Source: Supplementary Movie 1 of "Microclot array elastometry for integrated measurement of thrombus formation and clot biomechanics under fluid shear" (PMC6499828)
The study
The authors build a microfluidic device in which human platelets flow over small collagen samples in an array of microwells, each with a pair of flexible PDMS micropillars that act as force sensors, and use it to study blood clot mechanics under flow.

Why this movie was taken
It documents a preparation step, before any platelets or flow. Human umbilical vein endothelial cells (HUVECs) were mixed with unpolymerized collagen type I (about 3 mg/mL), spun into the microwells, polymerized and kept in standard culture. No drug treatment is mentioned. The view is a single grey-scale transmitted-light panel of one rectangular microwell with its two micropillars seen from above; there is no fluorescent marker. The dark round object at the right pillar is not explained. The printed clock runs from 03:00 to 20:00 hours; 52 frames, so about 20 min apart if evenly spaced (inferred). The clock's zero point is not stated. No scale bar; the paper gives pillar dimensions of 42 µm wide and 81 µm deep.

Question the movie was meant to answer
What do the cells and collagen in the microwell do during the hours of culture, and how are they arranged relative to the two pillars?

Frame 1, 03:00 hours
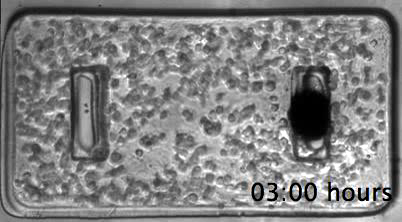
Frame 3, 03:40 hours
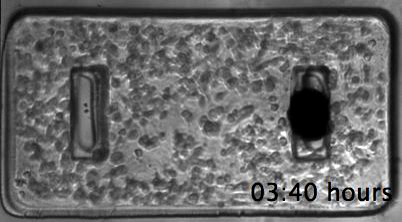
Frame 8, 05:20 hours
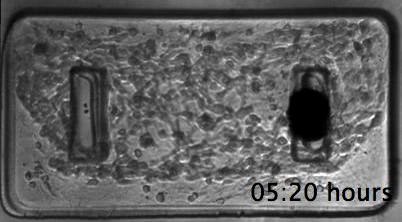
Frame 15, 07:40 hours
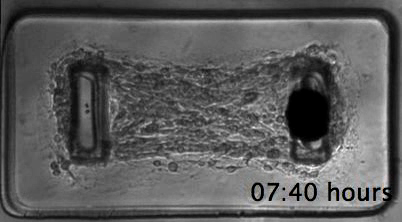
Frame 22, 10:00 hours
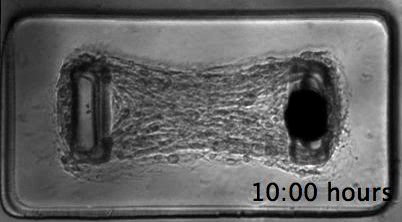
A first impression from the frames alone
The clear pillar starts to bend only when the last wall tether is lost, after stepwise release from the walls. Seen: one long side frees first (about 04:20-05:20). The other long side and the far end then go within 06:00-06:20. Behind the clear pillar a cell-filled tether with a straight, taut-looking edge remains until 06:40 and is gone by 07:00. The marks on the pillar top stay still until 06:40, then step inward and keep moving while the walls stay put. Inference: the tissue was already tense, and the wall tether balanced the band's pull on that pillar. Pillar readout would then underestimate force until every wall contact fails, and the failures look threshold-like rather than gradual. The corner works as an unplanned third anchor. A recoil on tether loss would give a natural estimate of stored tension.

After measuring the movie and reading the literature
A force post bends when its tether detaches
In one well where cells shrink a collagen gel, the left force-sensing post stayed almost still for over two hours and stepped inward in the same 20-minute interval in which the gel behind it let go of the wall; the right post gave weaker evidence of the same.

No control in this data set can decide cause: there is no tether cut, drug or finer sampling, and neither other movie shows gel compaction. What follows is one well, with one clear event and one weaker one.

Endothelial cells shrink a collagen gel that first fills the well and ends as a band between two flexible pillars. The first reader noticed that the clear left pillar starts to bend only when the last piece of gel holding to the wall behind it is lost.

The pixels bear this out closely. Two marks on the pillar top stay within 0.06 px from 04:00 to 06:20, shift by 0.14 px at 06:40, and reach 0.73 px at 07:00. The leg line and head top step by about the same amount; a poorly matched outer-edge box lags one frame. The walls change by 0.1 px or less at the step, and synthetic shifts are recovered to about 0.01 px. In that interval the tissue behind the pillar falls from full cover to 0.53-0.70 (seen). The pillar then creeps to about 3 px. The marks did not react when the long sides and the right end came free earlier.

The right end frees at 06:00-06:20. The right head arc, flat before, then steps inward by 0.35 px. This fits the same rule but is weaker: the right wall moves 0.13 px the same way, and the dark disc and head bottom had been wandering, so the disc's 0.63 px move only returns it to an earlier position. When the left tether goes, the right arc and disc do not move inward, though the head bottom does by 0.14 px.

The best reading is force balance: gel pulls on both faces of a pillar until one side lets go. Stored tension is inferred, helped by the drawn-in sides and aligned cells at 06:20. Several original claims are too strong. Movement begins slightly before full tether loss, so a sharp threshold is not shown. The step is a fifth of the final deflection. The readout bias concerns formation; the paper measures freed tissues from day 2, with 1.88 uN residual force.

The legend and figures show only compaction and the finished tissue. The principle is known: anchored collagen matrices released by hand recoil within 10 minutes, then contract slowly (PMC6650198), and makers of such tissues reduce surface adhesion with Pluronic. I found no plot of pillar deflection against wall release, but searched only open papers. It is a modest, useful instance of known mechanics.

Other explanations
1. Drift, focus or codec artefact of the left step (about 4%): against it, wall change 0.10 px or less at the step, unfrozen pixels, synthetic shifts recovered. For the right pillar drift is a real contributor: the right wall moves -0.13 px with it.
2. Coincidence: contraction rose steeply at 06:40-07:00 (about 12%). A global rise should pull both pillars in. At frames 12-13 the right arc went -0.37 to -0.31 and disc -0.75 to -0.63, not inward; the right head bottom went inward by 0.14 px, which speaks mildly the other way. One clear event cannot exclude this.
3. Reverse order: rising inward pull tore off the tether (about 9% as sole cause). The 0.15 px shift before full loss leaves room for it; finer sampling is needed.
4. Gel slack until release, then starts to pull: the sides had drawn in and cells were aligned by 06:20, which speaks against it, but 20-min frames cannot separate recoil from fast new contraction.

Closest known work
Nearest: PMC6650198 (passages opened): anchored fibroblast collagen matrices released by hand recoil rapidly within 10 min, then contract slowly; recoil gauges stored tension. Same: anchorage hides tension, release gives a step then slow change. Differs: manual release from a dish, no pillars. Left as new: a spontaneous wall release timed against a pillar sensor, in one well.
PMC9911700 (passages opened): fibroblast microtissues on two T-shaped PDMS cantilevers; baseline tension develops during formation; Pluronic F127 reduces adhesion. No release order against deflection in the passages.
PMC6422899 (passages opened): tissue gauges, Pluronic to impair adhesion; no release timing.
PMC6702460 (passages opened): gel separated from well walls to enable contraction; no pillars.
PMC12385777 (passages opened): one or two microstring tethers by design, not lost.
PMC7181791 (passages opened): ramp guides tissue onto cantilevers; no wall-release timing.
PMC5001707 (passages opened), PMC5037370 (not opened): related microtissues.

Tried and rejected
Drift and codec freezing rejected for the left step. Disc tracking in a check failed (optimiser stuck at zero) and was redone; a check returned nothing and was rerun. The disc edges touch dark cells (edge positions in a check are noisy), so the disc is weak evidence. Top-wall correlation in a check jumped with the tissue edge and was discarded; whole-pixel wall values in a check look locked and were not used as proof of stillness. A recoil-based force value was judged too coarse.

